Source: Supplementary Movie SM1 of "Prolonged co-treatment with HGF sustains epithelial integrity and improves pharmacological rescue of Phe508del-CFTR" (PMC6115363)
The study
The authors use human bronchial epithelial CFBE41o- cells stably expressing the cystic fibrosis mutant channel Phe508del-CFTR, grown as polarized layers on porous filters, and test how hepatocyte growth factor (HGF) affects channel function when combined with the corrector VX-809 and the potentiator VX-770.

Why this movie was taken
It is one of five example recordings (SM1-SM5) of the iodide influx assay. Cells co-express a halide-sensitive YFP (green), which dims when iodide enters the cell. The single panel is a confocal XZ (side-on) section through the layer, 10x objective, wide pinhole. The protocol is about 10 s of baseline, then rapid apical addition of iodide with forskolin, with or without VX-770 or the CFTR inhibitor inh172, and about 110 s more. The movie's treatment is not labelled; being first in the series it may be the DMSO vehicle control, but this is unsure. Printed clock 00:00 to 01:59 (read as min:s). Scale bar length not stated.

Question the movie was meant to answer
Does YFP fluorescence in the cells change over the recording, and if so when, how fast and by how much?

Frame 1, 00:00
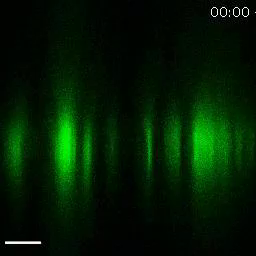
These are polarized bronchial epithelial cells whose apical membrane should carry CFTR, the anion channel that helps hydrate the airway surface. Phe508del-CFTR misfolds, and from other work most of it is held in the ER and degraded, so few channels reach that membrane and those that do open poorly and turn over quickly. VX-809 improves folding and delivery, VX-770 raises channel opening, and HGF is being tested as a way to increase the functional pool further. Forskolin will raise cAMP so that PKA phosphorylates CFTR and permits gating. Iodide added apically can then enter through open channels and bind the cytosolic YFP, quenching it, so the rate of dimming reports apical iodide permeability.

At 00:00 the cells should be in baseline, before iodide, with the YFP unquenched. A few cells or small groups shine strongly while neighbours are faint or dark, which probably reflects unequal reporter expression rather than unequal channel activity, so each cell must be judged against its own starting level. The tall streaks are stretched by the low-power optics and wide pinhole, so they do not give true cell height. One frame cannot show CFTR function or identify the treatment.

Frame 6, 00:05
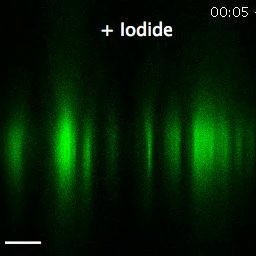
The epithelial cells hold a nearly steady baseline up to the iodide addition, which the movie marks at 00:05, sooner than the roughly 10 s in the protocol. Over these five seconds the bright and faint cells keep their own YFP levels to within about 1%, which is close to the frame-to-frame flicker. This suggests that halide levels and pH around the reporter are not shifting fast, so each cell's present brightness is a usable reference for later quenching. Five seconds is too short, however, to exclude a slow fade of a few percent per minute, so photobleaching cannot yet be ruled out.

No cell has clearly dimmed in the first labelled frame, but this says little yet about Phe508del-CFTR. Iodide must first mix down to the apical membrane and build up inside the cells. Forskolin, given with it, must raise cAMP so that PKA can phosphorylate whatever channels are there, which probably takes seconds to tens of seconds. The coming frames will show whether a functional apical pool exists; the treatment is still unknown.

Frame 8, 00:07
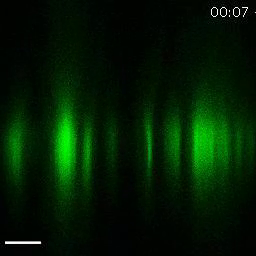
The epithelial cells show no measurable iodide entry in the first two seconds after the marked addition. The brightest cells keep essentially the same YFP signal, the dimmer ones vary no more than they did during baseline, and the ranking from cell to cell is unchanged. The upper margin of the layer does not lose signal; it is if anything marginally stronger, within the small vertical jitter of the recording, so there is no hint of quenching that starts at the apical side.

The lack of an abrupt drop argues against a large anion conductance already open at the apical membrane, provided iodide has reached the cells, and against a strong direct effect of the addition on the reporter. It does not yet show that Phe508del-CFTR is absent or inactive, because forskolin has probably not had time to raise cAMP and drive PKA phosphorylation fully.

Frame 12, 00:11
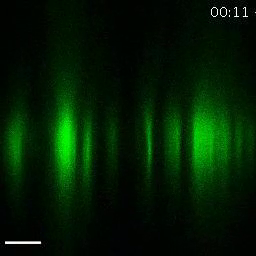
The epithelial cells still show no measurable net iodide entry six seconds after the marked addition. The brightest cell and the broad bright group hold their YFP signal, and the fainter cells change no more than they flicker from second to second, with no shared downward trend yet. The layer's signal now sits higher, so its upper margin is stronger and its lower margin weaker while the centre of the cells is unchanged; this is movement and not a change in cytosolic iodide.

Any apical anion conductance is therefore still too small for the reporter to reveal, assuming iodide has reached the membrane. This fits few surface Phe508del-CFTR channels that seldom open, but equally channels that PKA has not yet fully phosphorylated, since the forskolin-driven rise in cAMP is probably still building. Slow mixing above the cells could add to the delay. A vehicle or an inhibited layer would look like this, and so might a weakly corrected layer this early, so the treatment remains undecided.

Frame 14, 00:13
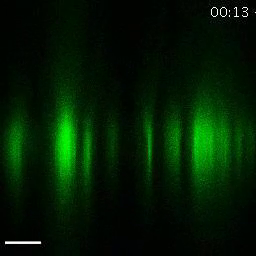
The epithelial layer's YFP is now about 1% below its baseline, eight seconds after the marked addition, which is only just outside the flicker. The brightest cell and the broad bright group are down by roughly this amount at the centre of each cell, while the fainter neighbours are too noisy to judge. The whole layer also sits lower than at 00:11, which explains most of the weaker signal along its upper margin. The layer rises and falls repeatedly, so mechanical or scanning jitter is a likelier cause than the fluid addition.

If the loss is real it could be the start of slow iodide entry or a slight photobleaching fade. Either way it is far from an abrupt quench, which adds a little weight to a small apical anion conductance, as expected if few Phe508del-CFTR channels are at the surface and open. It is not decisive, because cAMP and PKA phosphorylation are probably still rising. The treatment remains unknown.

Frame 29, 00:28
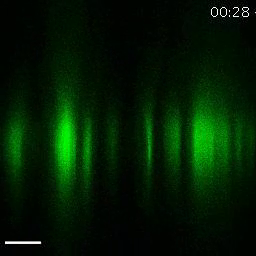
The epithelial cells are dimming, but very slowly: 23 seconds after the marked addition the layer's YFP is about 2.5% below baseline, roughly 1% lower than at 00:13. The loss is shared by the broad bright group, the brightest cell and most moderately bright neighbours, while the narrow bright cell between them has hardly changed. The brightest cell is not saturated, so its small fall can be read like the others. The layer has moved slightly up again, which strengthens its upper margin without hiding the loss at the cell centres.

Such a slow decline fits weak iodide entry, photobleaching, or both. Slow mixing is now a weaker explanation for the lack of a clear quench, and a small apical anion conductance a stronger one: few Phe508del-CFTR channels at the surface, rarely open, or blocked if inhibitor is present. By the same time the fastest companion recording of this assay has lost more than 20% of its YFP, so a strong, rapid response is not happening here. Activation could still be incomplete, and vehicle and inhibitor remain indistinguishable.

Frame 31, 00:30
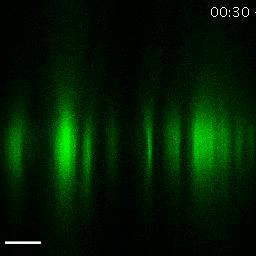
The epithelial layer's YFP stands about 3% below baseline 25 seconds after the marked addition, continuing the slow shared fade. From 00:28 to 00:30 itself the change is about half a percent, barely more than the flicker, so the broad bright group and the moderately bright cells look unchanged by eye. The layer sits lower again, which accounts for most of the weaker signal along its upper margin, so this is not a loss starting at the apical side.

Two seconds is too short to measure a slow influx, but there is no sign that forskolin has just brought a large pool of apical channels into activity. Sparse or rarely open Phe508del-CFTR remains the likeliest reason for so little quenching, with inhibitor block or still-incomplete PKA activation also possible, and photobleaching may supply part of the fade. The treatment cannot be told from this interval.

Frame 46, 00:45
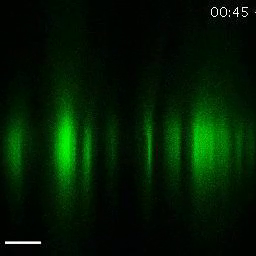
The epithelial cells have lost about 5% of their YFP signal 40 seconds after the marked addition, of which about 2% went between 00:30 and 00:45. The decline is gradual and shared: the broad bright group, the brightest cell and the moderately bright cells all sit below their 00:30 level, by more than the flicker. The layer is also slightly lower, which adds to the weaker signal along its upper margin but does not explain the loss at the cell centres.

This is a slow fade and not a quench with a clear step, so delayed mixing is an unlikely sole cause. Forskolin has probably raised cAMP substantially by now, and a large, phosphorylated apical pool should have dimmed the reporter much further. Weak iodide entry through few, rarely open Phe508del-CFTR channels or through another small pathway would produce such a decline, but so would mild photobleaching. Inhibitor block with some bleaching would look much the same, so the treatment is undetermined, although the slowness fits a vehicle control.

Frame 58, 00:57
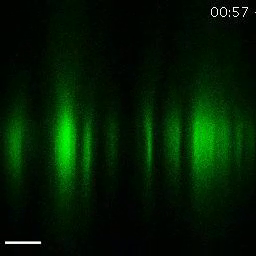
The epithelial cells continue their slow YFP loss, standing about 5.5-6% below baseline 52 seconds after the marked addition. From 00:45 to 00:57 the layer fades by roughly another half to one percent, shared by the broad bright group and the moderately bright cells, so the dimming seen at 00:45 has persisted and grown slightly. The layer sits higher again, which restores the signal along its upper margin and makes the loss hard to see without following each cell's centre.

Because the reporter follows iodide held in the cytosol, a small apical influx could be partly masked if iodide left across the basolateral membrane, but a large apical conductance should have outrun such a leak. Forskolin has now had nearly a minute to act, so incomplete PKA activation is a weaker explanation than before. Too few Phe508del-CFTR channels at the surface, opening too rarely, still fits best, as in a vehicle control, though inhibitor block with mild photobleaching would look similar.

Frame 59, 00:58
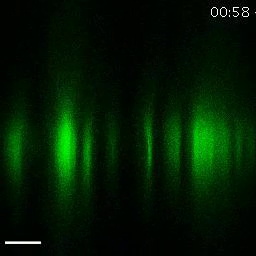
The epithelial cells show no change beyond flicker between 00:57 and 00:58, so the layer's YFP stays about 6% below baseline 53 seconds after the marked addition. The broad bright group and the moderately bright cells keep their signal at the cell centres, and the ranking from cell to cell is unchanged. The layer has dropped again, so the much weaker signal along its upper margin is not a loss starting at the apical side.

One second adds almost nothing about a slow influx, but it gives no sign of a sudden opening of apical channels. The small net apical iodide uptake inferred so far therefore stands, most likely because few Phe508del-CFTR channels reach the surface and those rarely open. Photobleaching may account for part of the accumulated loss, inhibitor block remains possible and the treatment unknown.

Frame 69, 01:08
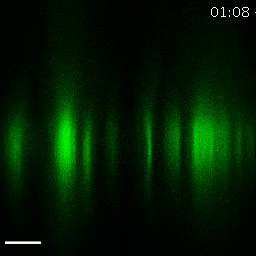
The epithelial cells have lost about 7% of their YFP signal 63 seconds after the marked addition, and from 00:58 to 01:08 the layer fades by about another 1%. The broad bright group, the brightest cell and most moderately bright cells share the decline. The layer sits higher again, so small differences along its margins reflect movement and not iodide entry.

The cells do not fade quite equally: the narrow bright cell has lost only about 1%, the broad group about 7% and the outer moderately bright cell about 8%. This could mean unequal iodide entry, but light from neighbours and small focus differences can do the same, and no cell quenches strongly. In the companion recordings of this assay, the layers that respond dim by far more over the same time, so a strongly rescued layer is now unlikely here. Sparse, rarely open apical channels still fit best, as in a vehicle control, but inhibitor block with photobleaching, or a small influx balanced by iodide loss, would look alike.

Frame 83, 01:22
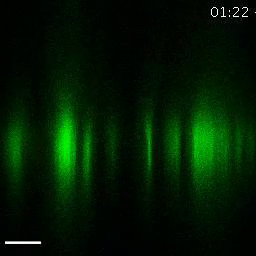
The epithelial cells have lost about 7.5% of their YFP signal 77 seconds after the marked addition. From 01:08 to 01:22 the broad bright group and most moderately bright cells fade by about another half to one percent, a slow shared decline with no step. The layer sits lower again, which accounts for most of the weaker signal along its upper margin.

With forskolin present for well over a minute, a delayed but substantial activation of apical channels is now also unlikely. Sparse, rarely open Phe508del-CFTR still fits best, as in a vehicle control, with inhibitor block the main alternative. Nothing in this layer itself proves that its YFP can respond to iodide, but companion recordings under the same marked protocol dim far more, one by about a third, so the assay and the reporter work. Whether iodide reached this particular layer as effectively is still assumed, and photobleaching may explain part of its fade.

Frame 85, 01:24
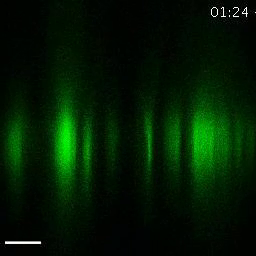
The epithelial cells show no change beyond flicker between 01:22 and 01:24, so the layer's YFP stays about 8% below baseline 79 seconds after the marked addition. The broad bright group and the moderately bright cells keep their signal over these two seconds, and the ranking from cell to cell is unchanged. The layer sits higher again, so the gains and losses along its margins are movement and not a change in cytosolic iodide.

Two seconds cannot reveal a slow influx, but there is no sign that a late pool of apical channels has just become active. The reading therefore stands: net apical iodide uptake is small, most likely because Phe508del-CFTR is sparse at the surface and seldom open, with part of the accumulated fade possibly photobleaching. Inhibitor block is still possible and the treatment unknown.

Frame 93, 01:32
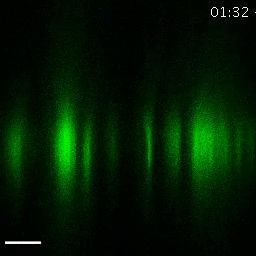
The epithelial cells have lost about 9% of their YFP signal 87 seconds after the marked addition. From 01:24 to 01:32 the layer fades by a little under 1%, again shared by the broad bright group and most moderately bright cells, with the faint cells too noisy to judge. Differences along the layer's margins again fit movement.

If cytosolic iodide is still low, as the largely unquenched reporter suggests, the concentration gradient into the cells should remain steep. The slow uptake therefore points to low apical permeability more than to a spent gradient, although a negative cell interior would oppose anion entry to some degree. Sparse, rarely open Phe508del-CFTR remains the likeliest cause, with inhibitor block unresolved and the treatment unknown. The fade could also include photobleaching, which this layer alone cannot separate from weak influx.

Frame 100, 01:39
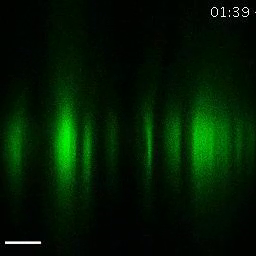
The epithelial cells hold at about 9% below their baseline YFP 94 seconds after the marked addition. From 01:32 to 01:39 any further loss is half a percent or less, not separable from flicker between these two frames. The layer sits higher again, so its stronger upper margin and weaker lower margin reflect movement and not a change in cytosolic iodide.

Halide-sensitive YFPs also brighten when the cytosol becomes more alkaline, so a pH rise could in principle mask some quenching, and a slight acidification could add to the fade. Masking of a large quench would have to match iodide entry closely in every cell for this long, which is improbable. Low net apical uptake remains the simpler reading, most likely from sparse, seldom-open Phe508del-CFTR, with photobleaching as a possible contributor, inhibitor block unresolved and the treatment unknown.

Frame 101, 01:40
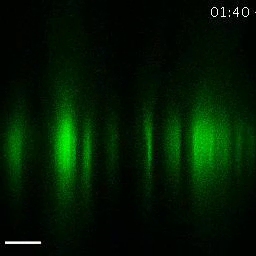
The epithelial cells show no change beyond flicker at the cell centres between 01:39 and 01:40, so the layer's YFP stays 9-10% below baseline 95 seconds after the marked addition. The broad bright group and the moderately bright cells keep their ranking. The layer sits lower again, so the weaker signal along its upper margin is movement and not iodide entering from the apical side.

One second cannot test a slow influx, but no late pool of apical channels has abruptly become active. Net apical iodide uptake therefore still appears small, most likely because Phe508del-CFTR is sparse at the surface and seldom open. Photobleaching could contribute to the accumulated fade, inhibitor block remains possible and the treatment unknown.

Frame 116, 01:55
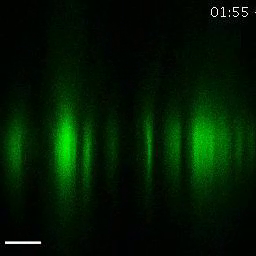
The epithelial cells have lost about 10% of their YFP signal 110 seconds after the marked addition, with less than 1% of this added between 01:40 and 01:55. The broad bright group and the brightest cell share the slow decline. The cells keep about nine tenths of their cytosolic YFP signal, which suggests that their membranes stayed intact and neither leaked much reporter nor let iodide flood in through damage.

The layer has therefore shown no rapid response, early or late, only a gradual fade of about 6% per minute at first and 4-5% per minute more recently. That fits low net apical iodide uptake, most likely because Phe508del-CFTR is sparse at the surface and rarely opens even with forskolin, but photobleaching would give a similar slope. A vehicle control fits, and inhibitor block cannot be excluded.

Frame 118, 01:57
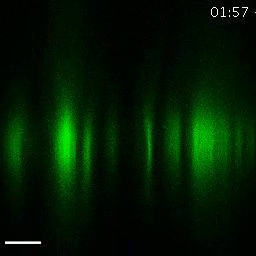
The epithelial cells show no change beyond flicker between 01:55 and 01:57, so the layer's YFP stays about 10% below baseline 112 seconds after the marked addition. The broad bright group and the moderately bright cells keep their ranking. The layer sits higher again, so the stronger upper margin and weaker lower margin are movement and not a change in cytosolic iodide.

Two seconds cannot test a slow influx. For the question asked, the YFP does fall, but gradually and without a step that would date an onset: about 10% in nearly two minutes. Net apical iodide uptake therefore appears small, most likely because Phe508del-CFTR is sparse at the surface and seldom opens despite forskolin, and some of the loss may be photobleaching. A vehicle control fits, inhibitor block is not excluded, and the reading still assumes effective iodide delivery to this layer.

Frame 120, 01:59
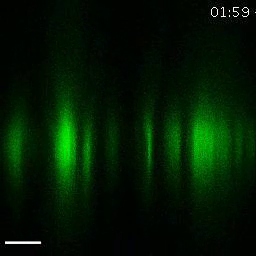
The epithelial cells end the recording with about 10% less YFP signal than at baseline, 114 seconds after the marked addition. From 01:57 to 01:59 nothing changes beyond flicker, and the layer sits lower again, so the weaker signal along its upper margin is movement and not apical iodide entry. Over the whole recording every cell bright enough to follow has faded, from about 3-4% in the narrow bright cell to about 12-13% in the outer moderately bright cell.

A loss this small and slow points to low net apical iodide uptake, most likely because Phe508del-CFTR is sparse at the surface and rarely opens even when forskolin should have raised cAMP and driven PKA phosphorylation. The companion recordings bracket it: three lose more, up to about a third, and one loses only about 5%. If illumination was the same, photobleaching explains at most about half of the fade here and weak iodide entry may explain the rest. This fits an uncorrected vehicle layer, but the treatments are unlabelled, so inhibitor block or a small influx matched by iodide loss cannot be excluded. A matching inh172 recording would show how much of the loss is CFTR-dependent.

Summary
Bronchial epithelial cells should carry CFTR in their apical membrane, where cAMP and PKA activate it. The Phe508del mutation keeps most of the channel from reaching the surface and makes the rest open poorly. Apical iodide entering through open channels would quench the cytosolic YFP, so dimming reports apical anion permeability. The cells held their YFP to within about 1% from 00:00 to the addition marked at 00:05, and no abrupt quench followed. Instead the layer faded slowly, by about 2.5% at 00:28, 5-6% at 00:57 and 10% at 01:59, and bright and faint cells largely kept their ranking. Small vertical shifts of the layer explain the fluctuating upper margin and hide this fade between neighbouring frames. Net iodide uptake was therefore small, most likely because few Phe508del-CFTR channels reached the surface and opened, and part of the fade may be photobleaching. This fits a vehicle control, but inhibitor block is not excluded and the treatment remains unknown.

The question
YFP does fall, by about 10% over the recording, at roughly 6% per minute in the first minute and 4-5% per minute near the end. The loss is seen in the broad bright group (about 11%), the brightest cell (about 9%) and most moderately bright cells. It becomes distinguishable from flicker by about 00:13, but no step ties its onset to 00:05: the five-second baseline is too short to tell a fade that began with iodide from one already under way. The movie answers clearly that no large, rapid quench occurs. The companion recordings give the scale: SM2, SM3 and SM4 lose about 17-20%, 21-24% and 33-35%, and SM5 about 5%. SM4 had already lost more than 20% by 00:28, so the reporter and the iodide delivery work in this assay. The treatments are unlabelled, so the cause of this layer's small response cannot be read from the movie.

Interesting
First, the layer fades about twice as much as SM5. If illumination was equal, photobleaching accounts for at most about half of the loss, and the rest could be weak iodide entry through residual Phe508del-CFTR or another route. Confidence is low to moderate, because the layers differ and SM5 also received iodide. An iodide-free addition and a matching inh172 recording would separate these.

Second, the cells fade unequally, from about 3-4% in the narrow bright cell to about 12-13% in the outer moderately bright cell. This may reflect unequal functional channels, but light from neighbours and small focus changes could cause it too, so confidence is low. Staining surface CFTR and recording a layer at higher magnification would test it.

Third, the slow fade limits what the other apical iodide routes, such as TMEM16A or SLC26 transporters, can be carrying, and it also bears on how forskolin was given. In a later study using the same kind of cells and assay, cells were stimulated for 30 min before iodide [PMC8727755]. If that was done here too, a delay in cAMP could not explain the weak response. Confidence is low to moderate. A calcium agonist such as UTP could test for inducible TMEM16A, and comparing forskolin given before and with iodide would test the delay.

